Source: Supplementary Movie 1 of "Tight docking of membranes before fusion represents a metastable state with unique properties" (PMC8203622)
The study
The authors use artificial membranes carrying purified rat neuronal SNARE proteins, with no cells, to examine the states two membranes pass through before they merge. Two sets of giant unilamellar vesicles (GUVs) with complementary SNAREs are mixed and imaged by confocal microscopy.

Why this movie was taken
It follows one pair of GUVs in contact over time. One GUV carries the lipid membrane dye DiD (magenta) and an unlabelled, activated Q-SNARE complex (syntaxin-1A and SNAP-25). The other carries synaptobrevin-2 labelled with Oregon Green 488 (green); its lipids are unlabelled, so green reports protein and magenta reports lipid. The synaptobrevin has a single-residue deletion (Δ84), known from earlier work to trap membranes at a docked stage. Single panel, two colours merged. The series covers about 1 min; the first frame was added from an image acquired 1 min earlier, so the first interval is longer than the rest. No clock or scale bar is printed; the exact frame interval is not stated.

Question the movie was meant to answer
What happens to a pair of GUVs in contact over time, and where are the membrane dye and the labelled synaptobrevin?

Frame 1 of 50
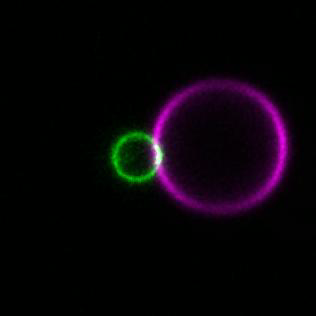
Two artificial membranes are docked through SNARE proteins but have not visibly exchanged lipid. The larger vesicle carries DiD and the unlabelled syntaxin-1A/SNAP-25 acceptor; the smaller one carries labelled synaptobrevin. In neurons, these proteins zipper from their membrane-distal N-termini toward their membrane anchors, pulling vesicle and plasma membrane together until they merge. The Δ84 deletion lies near the membrane-proximal end of the SNARE motif, and earlier work shows that it stalls membranes at docking. The movie therefore asks whether a stalled pair stays put or moves on: hemifusion would let DiD spread into the smaller vesicle's membrane, while full fusion would also let synaptobrevin reach the larger one and join the two interiors.

At this point DiD outlines only the larger vesicle, and synaptobrevin stays on the smaller one except where they share a contact patch. Synaptobrevin is brighter there than around the free membrane, so it has probably diffused in and been captured by Q-SNAREs across the gap. The patch is extended and follows the smaller vesicle's curve, bulging into its partner, which suggests adhesion over an area and a tenser small vesicle. Confocal resolution cannot distinguish close apposition from a small hemifused spot, but the absence of DiD spread argues against an open lipid connection.

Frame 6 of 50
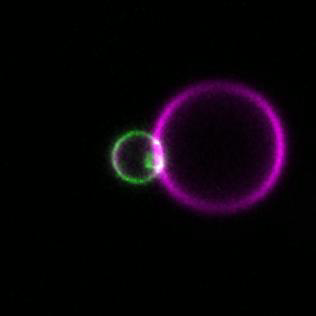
The pair has moved past simple docking: their outer leaflets have probably joined, the hallmark of hemifusion. DiD now tints the small vesicle's free membrane, most clearly on the side away from the contact, where it reaches about half the donor's level. The tint is weaker at its poles, matching the dye's orientation-dependent brightness on the larger vesicle. Synaptobrevin has not visibly spread into the larger vesicle, and both remain separate spheres, so full fusion is not evident. The lipid connection opened during the unfilmed minute between the first image and this one, so how it opened was not seen.

The contact has also widened and reorganised: synaptobrevin is now brightest at its ends, with relatively less between them. SNAREs are probably being squeezed to the rim as the bilayers press together or as a hemifusion diaphragm expands. DiD is not dimmer there, so two tightly apposed bilayers with a small connection remain possible. The synaptobrevin-rich, DiD-poor structure just inside the small vesicle may be folded membrane or displaced protein; its origin is unclear.

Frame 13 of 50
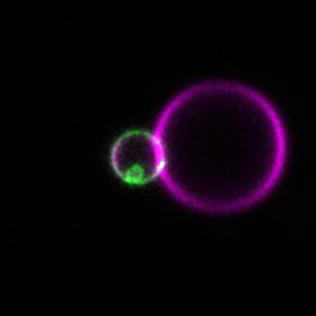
The pair now holds a contact that still admits lipid but excludes most synaptobrevin, without proceeding to full fusion. Synaptobrevin is now scarcer across the middle of the contact than on the small vesicle's free wall, as it has been since the interior structure moved off the patch, and it persists at the edges, most strongly at one. This supports the idea that bulky SNARE complexes are pushed to the rim as the bilayers press together; in small liposomes, Δ84 likewise gives tightly docked membranes (PMC5986196). DiD stays bright throughout the patch, which favours two tightly apposed bilayers over a wide hemifusion diaphragm. DiD on the small vesicle's free membrane has meanwhile climbed from about half to about 60% of the donor's level, so a small lipid connection, perhaps at the rim, is still open. Synaptobrevin still does not visibly enter the larger vesicle.

The interior structure, which I had read as folded membrane or displaced protein, is more likely a small vesicle enclosed in the small GUV: it resolved into a ring, then drifted along the inner wall away from the contact. Part of the earlier synaptobrevin signal at the contact was therefore this vesicle overlapping it. It carries much less DiD than the wall, as expected if its membrane is not freely connected to the outer leaflet through which dye probably spreads.

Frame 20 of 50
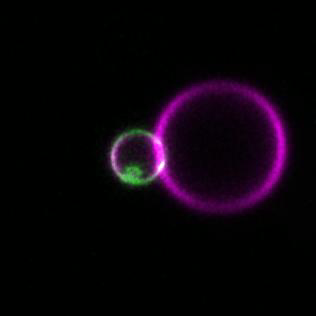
The pair stays docked and lipid-connected, with dye still crossing and no visible step toward full fusion. DiD on the small vesicle's free membrane keeps rising, from about 60% to nearly 70% of the donor's level, while the donor stays constant. Sharing only the outer leaflets should level off near half if both donor leaflets carry dye equally, so a simple outer-leaflet link may not be the whole story: some dye may also reach the inner leaflet, or the donor's dye may favour its outer leaflet. The slow climb fits a narrow connection; in other GUV pairs arrested at hemifusion, lipid took minutes to cross, which was also read as a small connection (PMC5374201).

Synaptobrevin remains at the edges of the contact, unevenly, and does not appear around the larger vesicle. It briefly rises across the middle too, then clears within a few frames, so the exclusion is either dynamic or was blurred by a small focus shift. Rim SNAREs are probably held there in complexes spanning both membranes.

The enclosed vesicle hovers beside the inner wall, away from the contact. Its ring sharpens and then blurs, most likely because it drifts through the focal plane, so this is not evidence of rupture or merger. While sharp, it shows a weak DiD ring, so its membrane may have some lipid link to the wall, although spill-over from the wall could add to it.

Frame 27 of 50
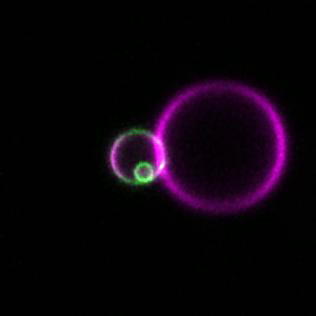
The contact remains docked and lipid-connected: DiD on the small vesicle creeps up further, to roughly three quarters of the donor's level, with the rise slowing. Synaptobrevin remains concentrated at the edges of the patch, dipping and recovering at the stronger one, and none is visible around the larger vesicle. If the rim complexes are still pulling, they have not opened a visible route for synaptobrevin to spread.

The enclosed vesicle first blurs, then returns as a sharp, intact ring that moves along the inner wall toward the contact, confirming that it had only left the focal plane. Its quick movement shows that it is not fixed to one spot, and its synaptobrevin-rich membrane does not visibly merge with the wall.

Its sides are now more clearly DiD-tinted than before, so it appears to be gaining dye along with the wall. It could be an inward bud whose narrow neck slides through the fluid wall and passes dye to it. A free vesicle remains possible if the tint is overlap or out-of-focus signal; no neck is resolved.

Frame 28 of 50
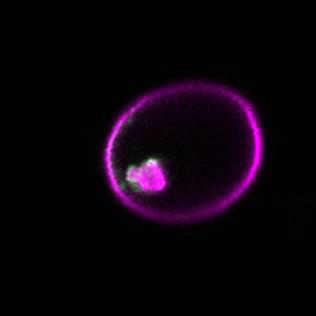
The pair has fused within a single frame interval: one closed DiD-labelled membrane now spans the space both vesicles occupied, so the docked, lipid-connected state was only metastable. The small vesicle's separate outline is gone. Synaptobrevin instead forms a faint continuous arc along the wall where the small vesicle had been and is near background around the rest. This is what a freshly joined membrane should look like before its proteins have mixed, and it argues that the small vesicle's membrane became part of the wall instead of being swallowed whole. The merged vesicle is oval rather than round, probably because the joined membranes have more area than a sphere of their combined volume needs.

Inside lies a crumpled, DiD-rich body edged with synaptobrevin. It is probably the old contact patch, cut loose when fusion occurred at its SNARE-rich rim and the opening ran around it. The opening fell between frames here, but another Δ84 pair filmed in the same study was caught with the membranes open at one edge and the patch swinging inward, still attached at the other, before a similar body appeared inside. Strong DiD in the body supports a patch of two apposed bilayers. The enclosed vesicle is no longer a distinct ring and may be part of this clump.

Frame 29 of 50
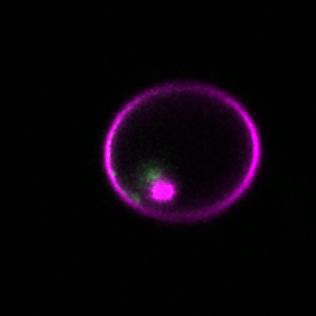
The fused vesicle is relaxing, and its proteins are starting to mix. The tilted, uneven oval of the outer wall has become a smoother ellipse, as expected when bending and tension even out in a fluid membrane, though it is still not a sphere. The synaptobrevin arc has dimmed by about a third and lengthened beyond the small vesicle's former place, so the protein is diffusing into the wall that came from the larger vesicle. No second opening or outline appears, which supports completed fusion.

The crumpled body is now compact, rounded and still very rich in DiD. The excised contact patch has probably folded up or closed into a small vesicle, since a loose bilayer avoids exposed edges; a tumbling sheet seen from a new angle could look similar, and its signal is too bright to show a lumen.

The brightest synaptobrevin lies beside this body as a blur. That may be the enclosed vesicle, out of focus, so I may have assigned too much of the clump's synaptobrevin edging to the old contact rim.

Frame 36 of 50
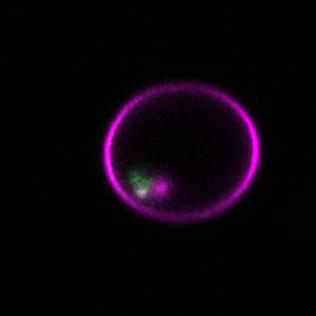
The fused vesicle has reached a stable shape while synaptobrevin keeps spreading through its wall, and the membrane inside is sorting into two distinct bodies. The outer wall stays the same smooth ellipse with no second opening, so the fast relaxation is over. Synaptobrevin on the small vesicle's former side has fallen by about half again and has risen slightly on the opposite side, a faint ring now running round most of the vesicle. This is the protein mixing that full fusion allows and that never occurred while the pair was docked. The remaining flattening fits membrane area in excess of what its enclosed volume needs.

The DiD-rich body dims abruptly early on, then stays small and blurred. This is probably tumbling or drift out of the focal plane, because dye loss or bleaching would not spare the wall. Beside it, the synaptobrevin body sharpens, with one end also carrying DiD. Their separation supports the view that this is the former enclosed vesicle and not the edge of the old patch; the mixed end could be a retained piece of rim or overlap. They stay neighbours, perhaps tethered by SNAREs.

Brighter synaptobrevin spots appear at changing places along the nearby wall, suggesting mobile SNARE clusters in the fused membrane or small vesicles attached to it.

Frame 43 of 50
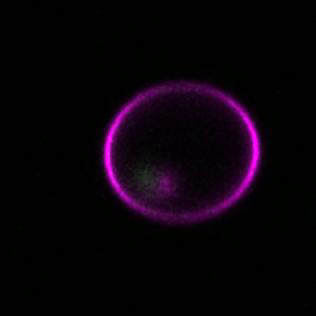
The fused vesicle is now stable, and the remaining motion is in the membrane left inside it, which moves as one loosely joined group. The outer wall keeps the same smooth, slightly flattened outline, so no excess area is being visibly shed or reabsorbed.

The synaptobrevin body and the DiD-rich body stay side by side while each brightens and fades. DiD peaks early, synaptobrevin partly recovers later, and both end faint and blurred. This recovery argues against steady bleaching or breakdown and suggests that the pair tumbles and drifts out of focus. Keeping the same neighbour strengthens the case for a link, through SNAREs or a membrane strand, though none is resolved.

The mixed end loses its DiD signal just as the DiD body is brightest, so simple overlap with that body is less likely. It is probably a separate scrap carrying both labels, perhaps from the old rim.

Synaptobrevin now forms a dim ring round the wall, still somewhat brighter on the small vesicle's former side but changing only slowly, so mixing is nearing completion. Brighter spots still appear intermittently, consistent with mobile clusters or attached small vesicles.

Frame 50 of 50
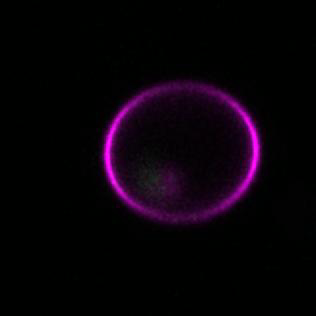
The fused vesicle has reached its end state, with synaptobrevin now nearly even along its sides. Its DiD-labelled wall keeps the same slightly flattened outline. A dim synaptobrevin ring runs round it, almost as strong opposite the small vesicle's former place as there, and at about the level expected from dilution over the larger membrane. The two internal bodies stay side by side, faint and blurred, with only frame-to-frame flicker, as if resting mostly outside the focal plane. Neither visibly rejoins the wall, so the membrane enclosed at fusion remains separate for as long as we can follow it. Their continued pairing still favours a link, though two bodies settled together would look similar. The scrap carrying both labels is no longer distinguishable.

Overall, this pair docked, shared lipid increasingly, held a tight contact with SNAREs at its edges, then fused abruptly and mixed its membrane protein. In this pair, Δ84 probably delayed fusion without preventing it. The SNARE-rich rim is the likely opening site, but the opening itself was not captured.

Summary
SNAREs zipper across the gap between two membranes and pull them together. The Δ84 deletion is meant to stall this at docking. In the first image the pair was docked: DiD marked only the Q-SNARE GUV, and synaptobrevin was enriched at the contact. By frame 6, about an unfilmed minute later, DiD had reached the smaller GUV's free membrane at about half the donor's level, probably through joined outer leaflets. It kept climbing, to roughly three quarters by frame 27. From about frame 8 the contact was rich in DiD, with synaptobrevin mainly at its edges, apart from a brief return to the middle around frames 16–17.

Between frames 27 and 28, roughly half a minute into the continuous series if frames are evenly spaced, the two outlines became one. A folded, DiD-rich body, probably the old contact patch, was left inside with synaptobrevin-bearing membrane, probably including a vesicle already enclosed in the smaller GUV. Synaptobrevin first lined only the part of the wall where the smaller GUV had been, then spread round the fused wall, nearly even along its sides by frame 50. The wall relaxed into a smooth, slightly flattened shape, and the inner bodies stayed paired, fading in and out of focus.

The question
The movie answers this clearly for the sequence of states and partly for the mechanism. The pair docked (frame 1), shared lipid while staying separate (frames 6–27), then fused (frame 28). DiD began on one GUV, increasingly marked the other, stayed bright across the contact, and finally marked the fused wall and an inner body. Synaptobrevin moved from enrichment over the contact to its edges, never visibly entered the larger GUV before fusion, and afterwards spread thinly through the shared wall as well as remaining inside.

Hemifusion is inferred from lipid crossing without protein crossing; confocal cannot separate the leaflets, and DiD above half the donor's level suggests that outer-leaflet sharing alone may not explain it. The opening fell between frames, and no contents marker was present. One pair cannot show how often Δ84 permits fusion.

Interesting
1. Synaptobrevin leaves the contact centre while DiD stays (mostly frames 8–27). Tight apposition may squeeze out bulky SNARE complexes. I am fairly confident of the exclusion, less of its cause. Test: label syntaxin too, and measure membrane spacing by cryo-electron microscopy of similar vesicles.

2. DiD rises slowly on the smaller GUV before fusion (frames 6–27), past the half expected if only outer leaflets mix and both donor leaflets carry dye equally. A narrow lipid connection fits the speed; dye reaching the inner leaflet, uneven donor labelling or display scaling could explain the level. The other Δ84 pair filmed in the study showed no such rise before it fused, so visible dye transfer is not always seen first. I am confident of the rise, unsure of its route. Test: quench outer-leaflet dye, or bleach the smaller GUV and watch recovery.

3. Fusion leaves DiD-rich membrane inside (frames 28–50), suggesting that an opening at the rim ran around the patch and cut it loose. The other pair was caught open at one edge with its patch still hinged at the other, and the synaptobrevin arc on the fused wall argues against engulfment of an intact vesicle, so I am fairly confident. The fused outline looks wider than the two volumes predict, perhaps from flattening or a changed optical section. Test: high-speed imaging with contents dyes, a different lipid dye in each GUV, and z-stacks.

